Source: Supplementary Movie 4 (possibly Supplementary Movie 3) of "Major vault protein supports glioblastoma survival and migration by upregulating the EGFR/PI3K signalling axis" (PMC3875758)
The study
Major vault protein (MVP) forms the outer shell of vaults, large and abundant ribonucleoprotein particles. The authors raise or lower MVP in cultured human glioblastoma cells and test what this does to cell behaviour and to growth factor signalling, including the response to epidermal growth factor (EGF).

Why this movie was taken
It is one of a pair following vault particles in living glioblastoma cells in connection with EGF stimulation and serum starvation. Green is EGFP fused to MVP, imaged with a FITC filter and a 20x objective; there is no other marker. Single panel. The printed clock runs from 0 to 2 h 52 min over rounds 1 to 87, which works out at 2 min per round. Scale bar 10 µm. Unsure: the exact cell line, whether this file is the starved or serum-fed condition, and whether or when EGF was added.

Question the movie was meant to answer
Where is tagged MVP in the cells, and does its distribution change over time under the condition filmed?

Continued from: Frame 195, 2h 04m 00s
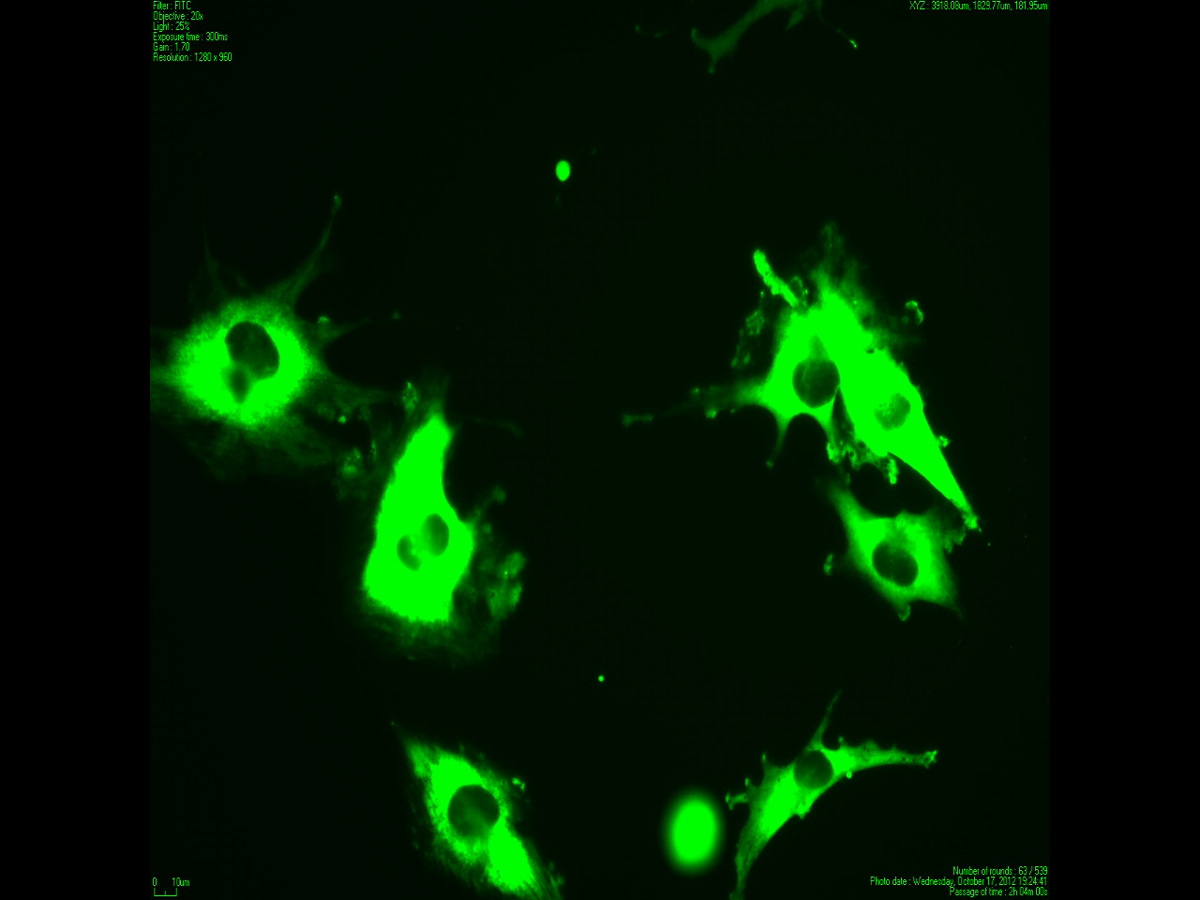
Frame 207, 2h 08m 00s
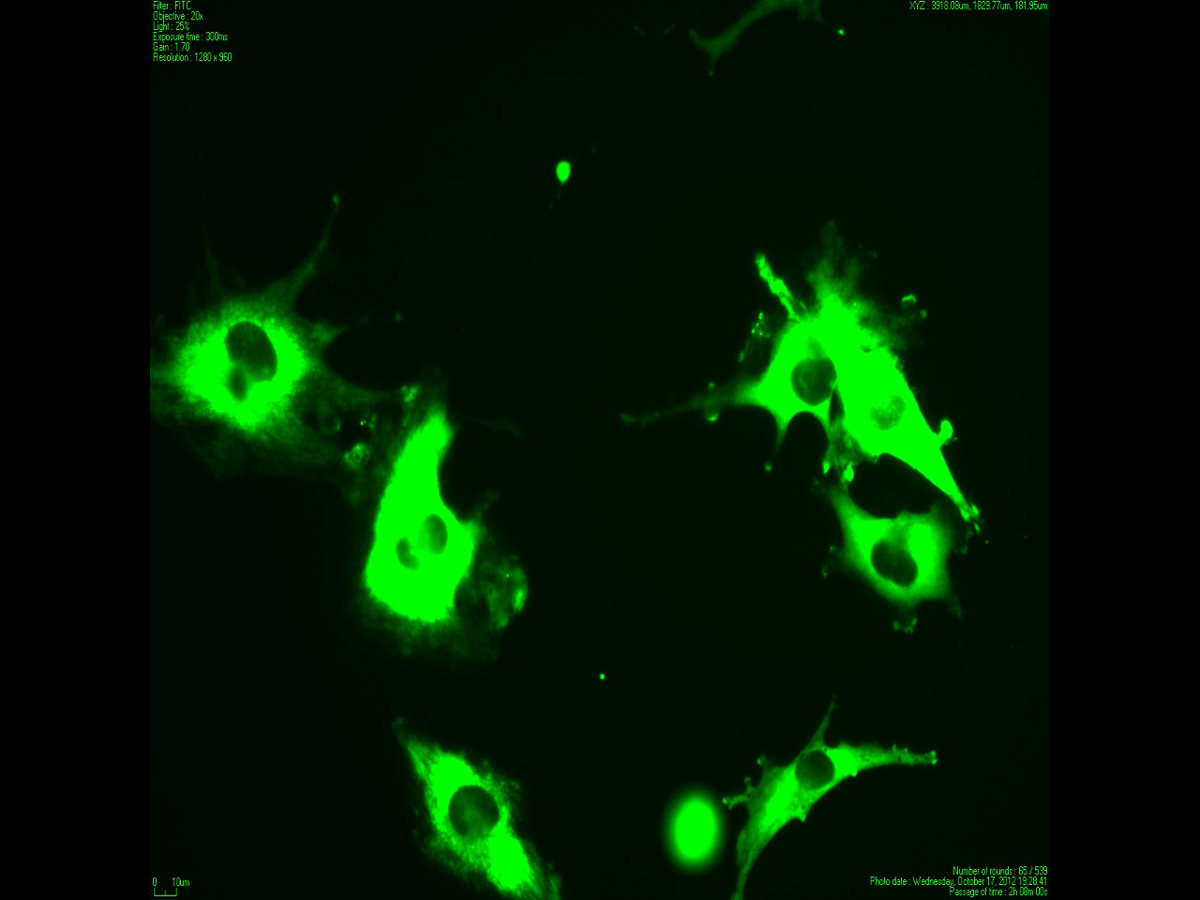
The elongated cell withdraws the inner edge it had just built. Most of its perforated, MVP-bright edge facing the dimmer cell is lost, leaving a smoother flank and a narrow web with a few bright lobes. At the same time a small knob on its outer flank swells into a smooth, stalked lobe about 7 µm across. This revives the idea that its two sides compete, though the evidence remains mixed. The round, unfolded shape could instead be a bleb, filled by cytoplasm under contractile pressure. Its nucleus stays partly masked.

The uppermost cell's lacy rim collapses into small bright dots, more likely crumpled membrane than vault clusters. The dimmer cell loses ruffles on both flanks as a pair of lobes appears beyond its lower edge, while the two-nucleus cell's side ruffle gathers into a curved rim.

The rounded cell remains a smooth ball with no sign of division or fragmentation, so its fate stays open. Elsewhere, MVP stays cytoplasmic.

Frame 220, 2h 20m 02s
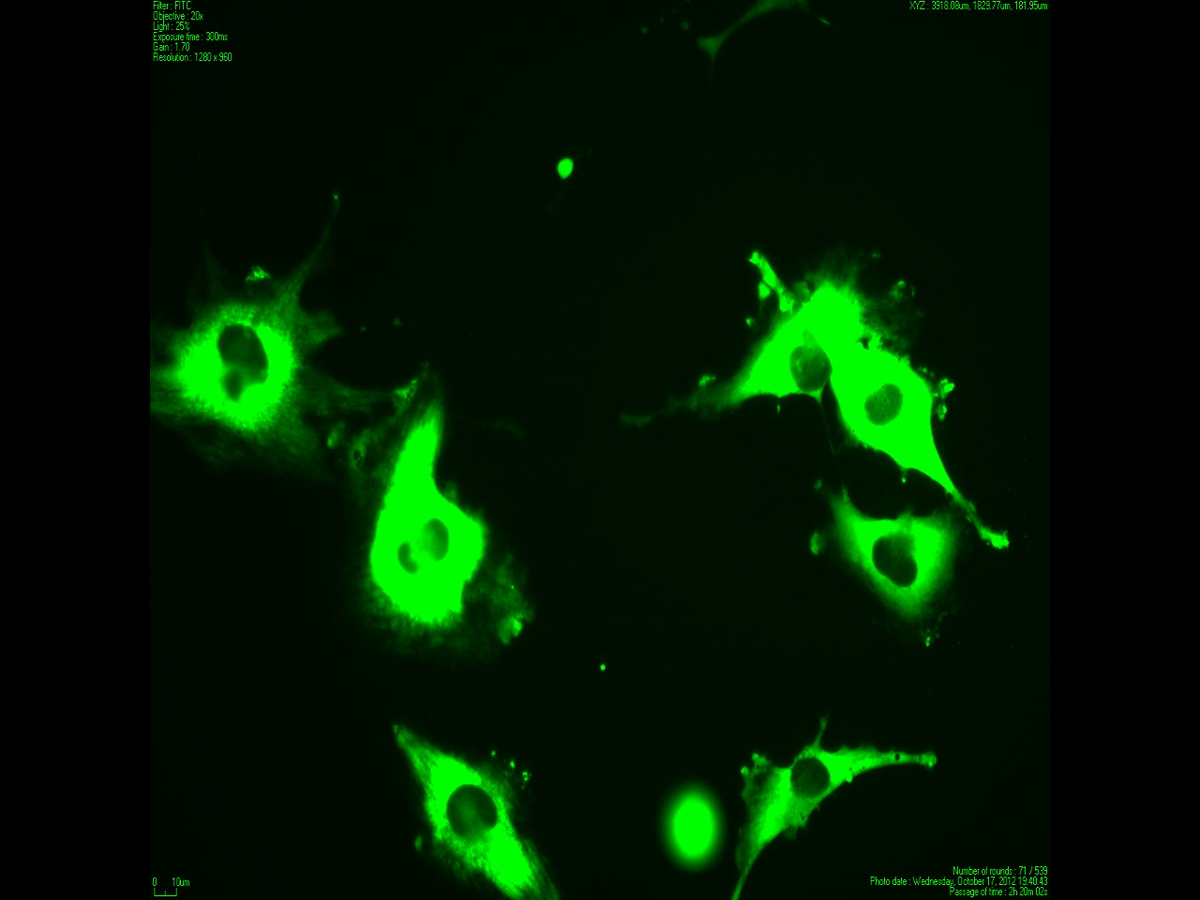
The elongated cell stretches along its axis, and its nucleus re-emerges as a clear dark oval by 2h 20m. This second unmasking accompanying a shape change again favours thinning of overlying cytoplasm over MVP export. Its lower tip, bright with MVP, advances roughly 15 µm while the shaft behind it thins. Its stalked outer lobe grows and becomes perforated by 2h 12m, then disappears by 2h 16m as ruffles form higher on that flank. That texture makes my bleb suggestion less likely than a folded ruffle.

The web toward the dimmer cell shrinks to a thread. The uppermost cell thins its lower process by 2h 16m, then retracts about 25 µm within 4 min, leaving a taut edge, probably after adhesion release under contractile tension.

Elsewhere, the far-left and lower-left cells raise MVP-bright ruffles by 2h 16m that shift or fragment by 2h 20m. The rounded cell remains unchanged; its fate stays open. MVP is otherwise cytoplasmic, with no shared response evident.

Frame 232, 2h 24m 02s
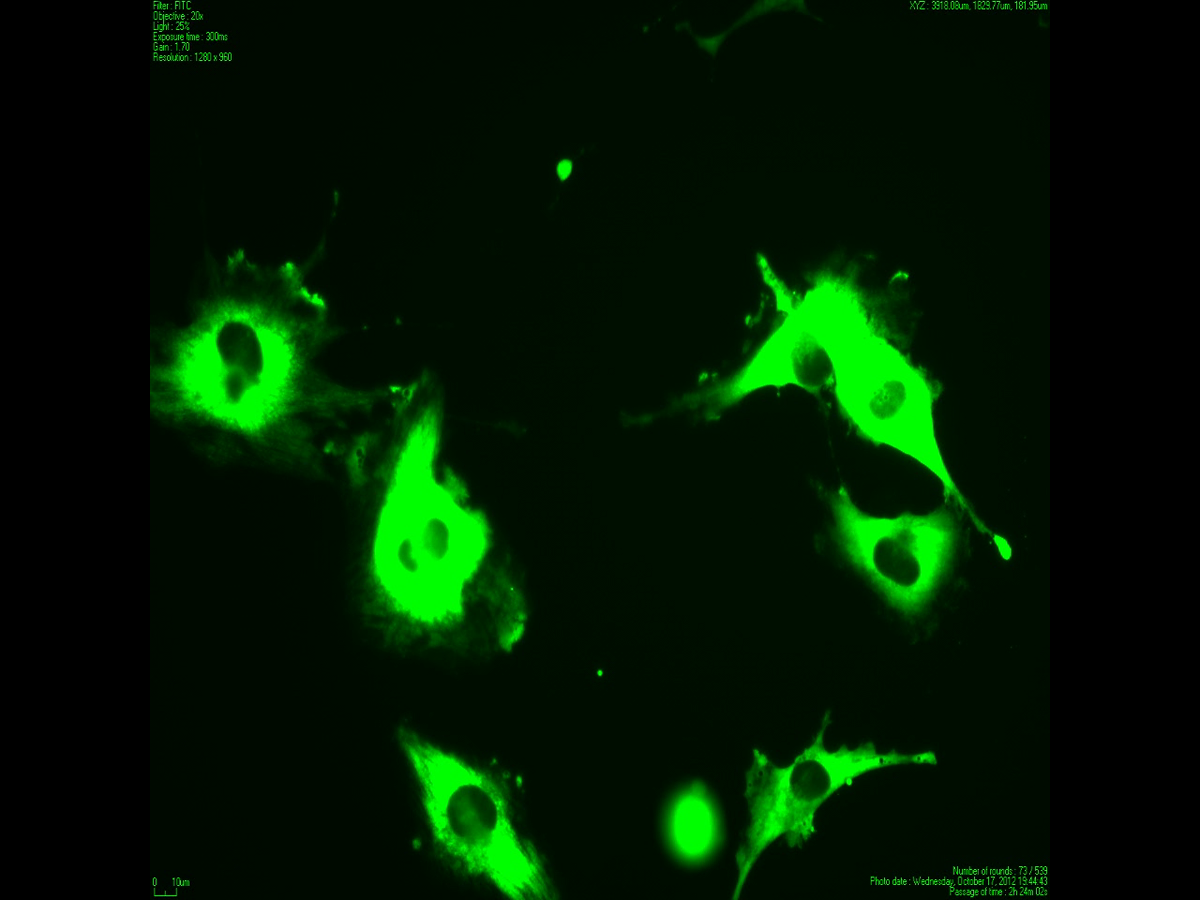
The elongated cell clears ruffles from both flanks and gathers cytoplasm into its lower tip. Its outer folds shrink to a low bump and the inner knob disappears, while the ragged tip becomes a smooth, MVP-bright bulb, about 6 µm further out on a thinner stalk. Contraction may be squeezing cytoplasm into an end that still holds the substrate, though membrane tension alone could bead the process. Its nucleus stays visible but mottled with bright specks, more likely cytoplasm above or below it than vaults inside.

The rounded cell shows its first change in several notes: a small bulge at its upper pole. This may be a bleb, which would fit mitosis, detachment or early death, so its fate stays open.

The far-left cell exchanges one compact ruffle for a row of MVP-bright patches as its long process thins. The dimmer cell loses its marginal patches, and the brighter lower-pair cell gains frilled folds. MVP still follows local edge turnover and otherwise remains cytoplasmic.

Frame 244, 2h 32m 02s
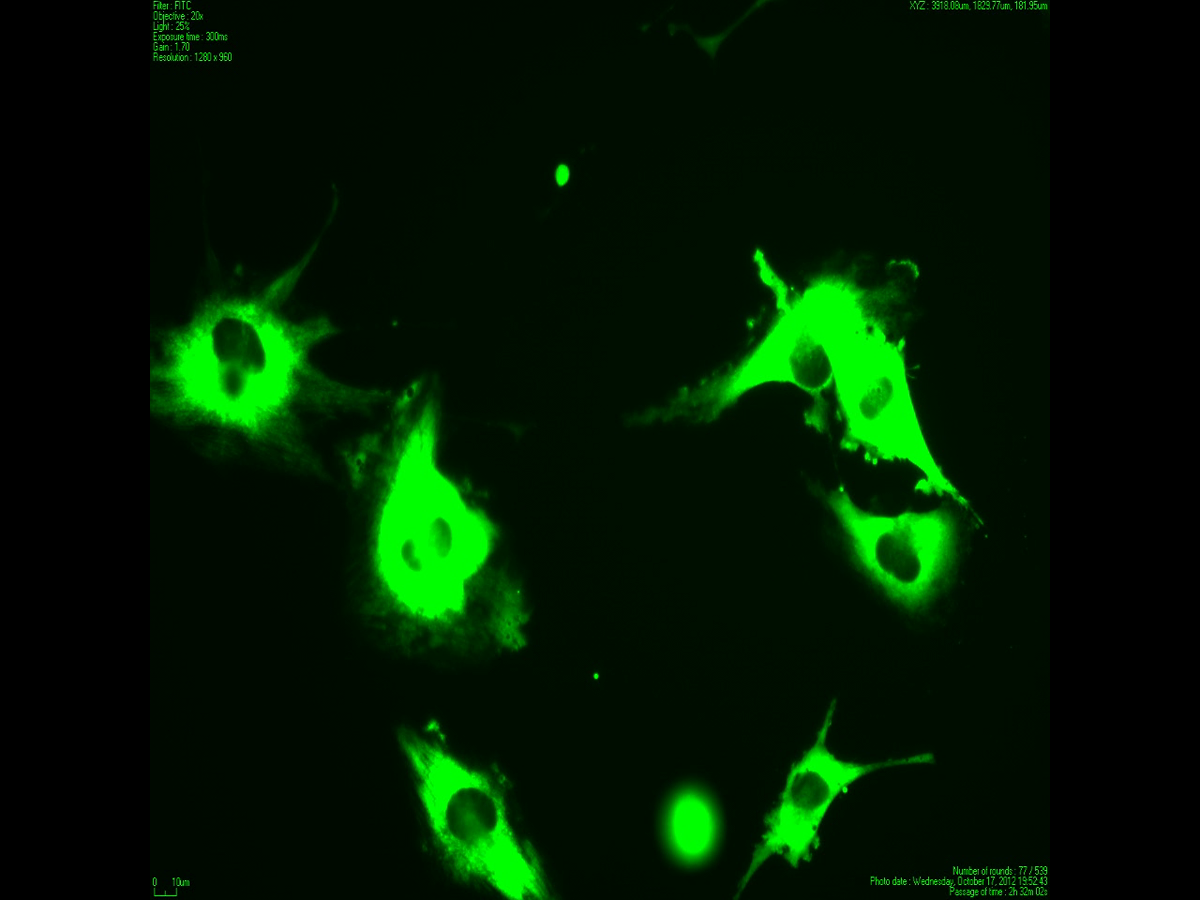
The elongated cell gives up its lower process and builds ruffles on its inner flank. By 2h 28m the terminal bulb flattens and its MVP-rich cytoplasm fills the shaft, while the end draws back only about 7 µm; by 2h 32m the thick process has shortened by roughly 20 µm more. The fine beaded strands left along its path are probably retraction fibres, membrane still stuck where adhesions held. Lobes appear on the inner flank by 2h 28m, before the main withdrawal, so released tension cannot be their sole cause.

The brighter lower-pair cell loses its frilled folds and narrows around its nucleus while keeping anchored processes. Its partner narrowed similarly before rounding, but this cell has not rounded.

The rounded cell's polar bulge is gone by 2h 28m, consistent with a transient bleb but not revealing its fate. The far-left cell also clears its bright patches, leaving slender processes, while the lower-left cell raises a new tip ruffle. MVP otherwise remains cytoplasmic, with nuclei dark or partly masked.

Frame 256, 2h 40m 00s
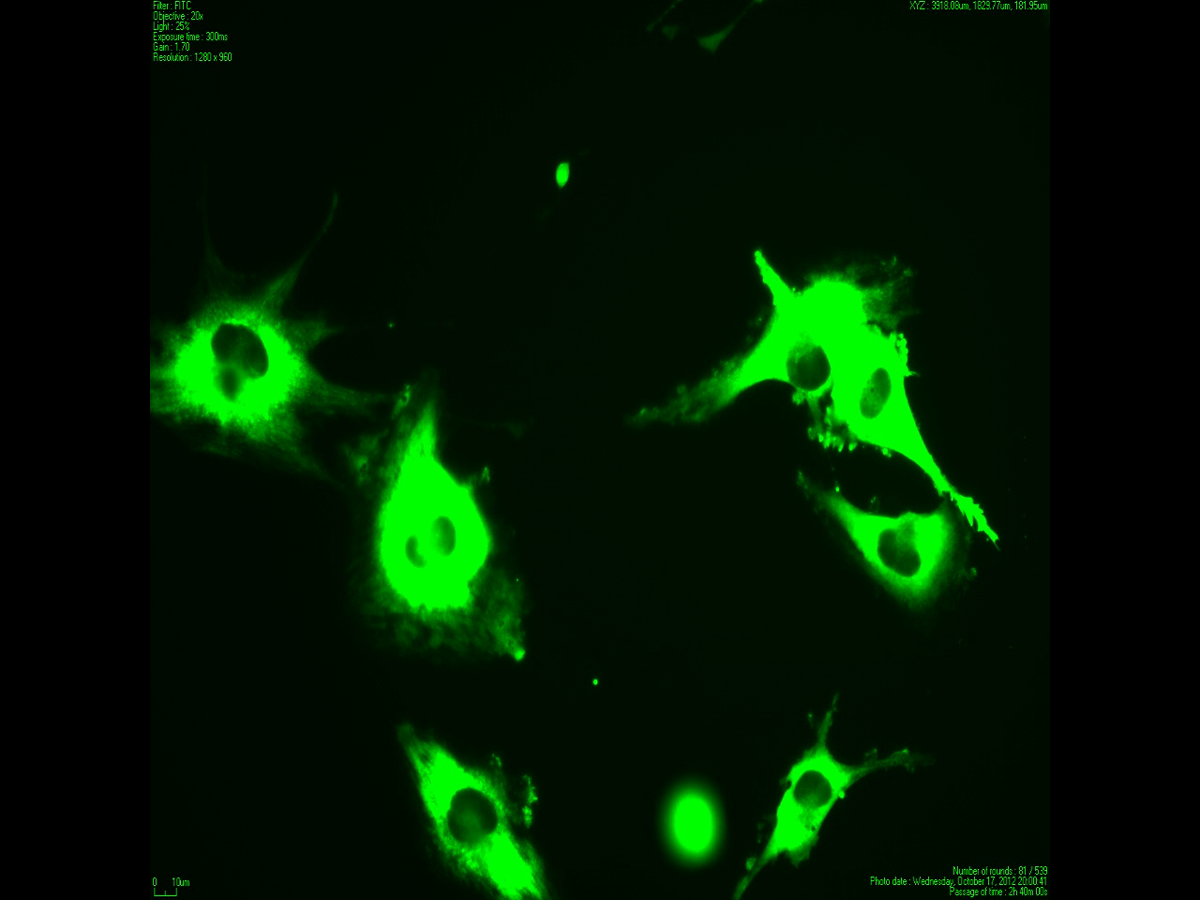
The elongated cell rebuilds the lower process it had just given up, so that withdrawal was temporary. By 2h 36m MVP-bearing cytoplasm refills the path of the beaded strands, roughly 15–20 µm in 4 min, and by 2h 40m a saw-toothed process reaches roughly 8 µm further. This supports the retraction-fibre reading: strands still attached probably guided re-spreading, with cytoplasmic flow adding to actin-driven protrusion. The lower inner flank smooths as lobes build on the outer flank and in the crevice beside the uppermost cell, where ownership is unclear. Its nucleus clears and loses most specks, favouring overlying cytoplasm.

The uppermost cell loses its curled fan rim, while the lower-left cell trades its tip ruffle for flank ruffles. The brighter lower-pair cell's side process thins and beads by 2h 40m, probably as cytoplasm drains inward.

The rounded cell appears to raise its polar bulge again at 2h 36m and lose it by 2h 40m. Recurrent blebbing would suggest an active contractile cortex, but its fate stays open. Elsewhere, MVP remains cytoplasmic.

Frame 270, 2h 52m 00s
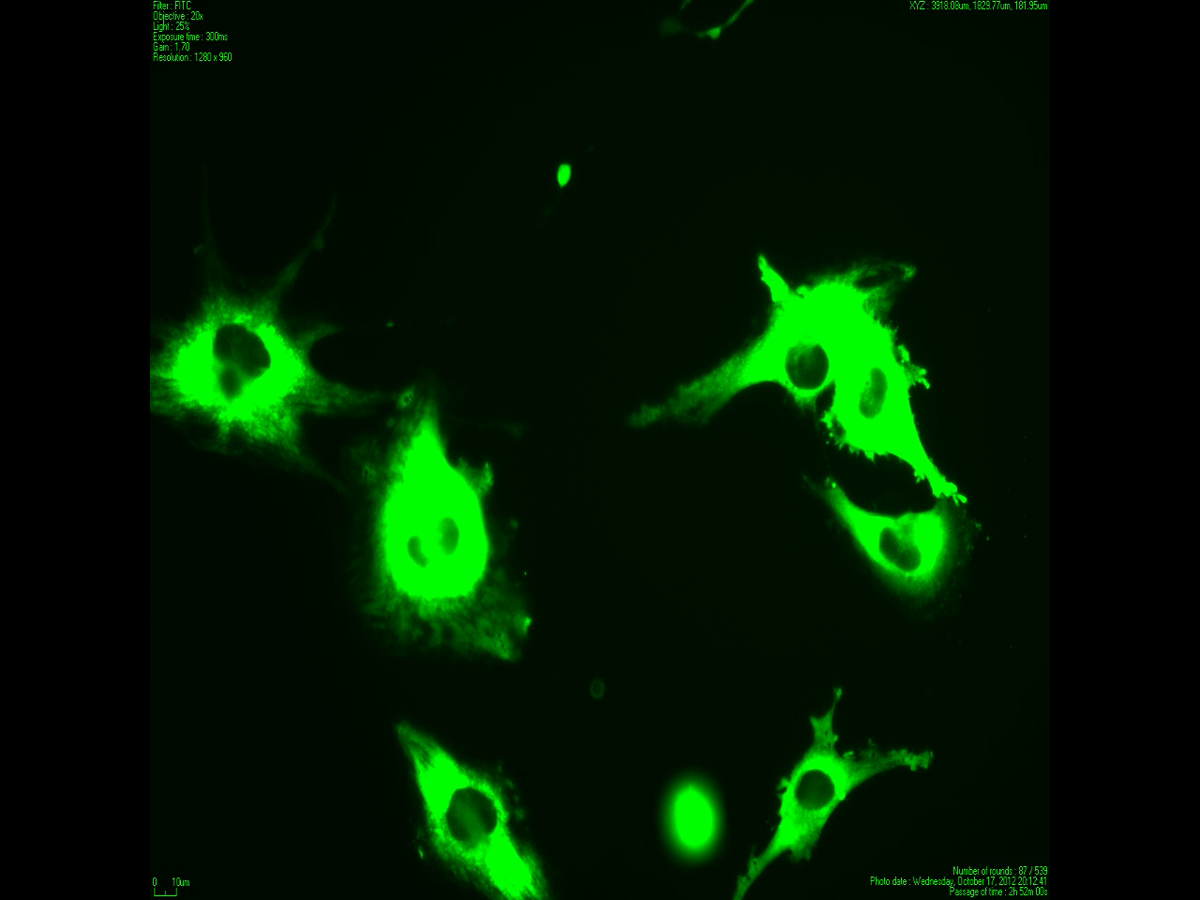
The elongated cell again withdraws its lower process and spreads on its inner flank. The process holds through 2h 44m, then retracts roughly 20 µm by 2h 48m and ends in small MVP-bright knobs. The body fills toward the crevice with a scalloped edge over the same 4 min, so cytoplasm may be moving there as adhesions release, alongside local actin assembly. Its nucleus looks slimmer and speckled, more likely from overlying cytoplasm than MVP entry.

Most cells are nonetheless quietening together. Edge turnover across the field has drifted down since about 2h 30m and is now about a third below its earlier level, although the lower-left and brighter lower-pair cells stay active. A falling growth signal, light stress or chance could each explain this.

The dimmer cell of the cluster compacts, and its nucleus folds along a cleft into two lobes; the surrounding cell has not divided, so this is probably deformation by its crowded cytoplasm. The brighter lower-pair cell refills its beaded side process, so any draining I suggested was temporary.

The rounded cell raises a bulge at its opposite, lower pole at 2h 44m but still shows no division about an hour after rounding, leaving its fate undecided. Throughout the movie, tagged MVP remains mainly cytoplasmic and follows edge turnover, with no clear nuclear relocation; neither EGF addition nor starvation can be inferred from that.

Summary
These glioblastoma cells keep tagged MVP mainly in the cytoplasm while continually rebuilding their edges. Actin polymerisation probably pushes out lamellae and ruffles and actomyosin contraction pulls them back, with MVP-bearing cytoplasm following. By 12 min, new lamellae are dim behind bright rims, and individual ruffles come and go within minutes.

The elongated cell is the most mobile. It releases its rear tail between 20 and 28 min, alternates ruffles between its flanks, and carries its nucleus almost 50 µm toward the uppermost cell by the end. It contracts around 1h 16m, re-spreads by 1h 32m, and repeatedly withdraws and regrows its lower process after 2h 28m. The two-nucleus and lower-left cells ruffle almost in place, though the two-nucleus cell draws in one flank by up to 20 µm between about 1h 36m and 2h 20m and then partly refills it.

The dimmer lower-pair cell rounds up between 1h 44m and 2h 04m and neither divides nor re-spreads by 2h 52m. For most of the movie ruffling and retraction are staggered from cell to cell, with no common onset. The exception is late: from about 2h 30m most cells quieten, and edge turnover falls by about a third.

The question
The movie partly answers it. Location is clear at this resolution: MVP signal is densest around mostly dark nuclei, thins in lamellae and brightens at ruffles (0h 00m, 0h 44m, 2h 52m). Locally, its distribution changes within minutes as edges turn over, but the overall cytoplasmic layout persists. Nuclei fade temporarily in the two brightest cells: the two-nucleus cell from about 56 min and the elongated cell around 1h 16m, both clearing again by about 1h 36m. Uneven, front-like fading, with dark nuclei in thinner cells, favours overlying cytoplasm over MVP entry. The rounded cell (2h 08m, 2h 52m) cannot be judged.

Saturation, widefield blur and no volume marker leave true edge enrichment unresolved, and individual vaults are invisible. A companion field clocked over the same hours shows the same cytoplasmic layout and staggered ruffling but no late quieting. Because neither file states its treatment, no change can be attributed to EGF or starvation.

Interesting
1. MVP-bright ruffles often border small dark holes (0h 44m). Vaults might accumulate where macropinosomes form, but folded, thick cytoplasm and gaps between folds are simpler explanations. The association is clear; its meaning is uncertain. Compare EGFP-MVP with free mCherry in unsaturated confocal images, and add fluorescent dextran to test for uptake.

2. The rounded cell stays a ball for about 50 min, with small bulges at 2h 24m, 2h 36m and, on the opposite side, 2h 44m. It could be in prolonged mitosis, detaching or dying. Rounding is certain; its cause is not. Follow it longer with a histone marker and a caspase or membrane-integrity dye.

3. A small MVP-poor zone sits against the nucleus in several cells: a round one in the far-left cell throughout, and blurred ones in the uppermost cell (0h 28m) and the dimmer cluster cell (2h 04m). Crowded Golgi or centrosome membranes may exclude vaults there, or the far-left zone may be a vacuole or second small nucleus. I am confident the zones exist, not of what they are. DNA, Golgi and centrosome markers would tell. The same DNA label would settle whether the two-nucleus cell is truly binucleate: its nuclei look separate at 2h 52m, but bright cytoplasm hides their margins by then, and they had already appeared to part and rejoin between 1h 08m and 1h 36m.

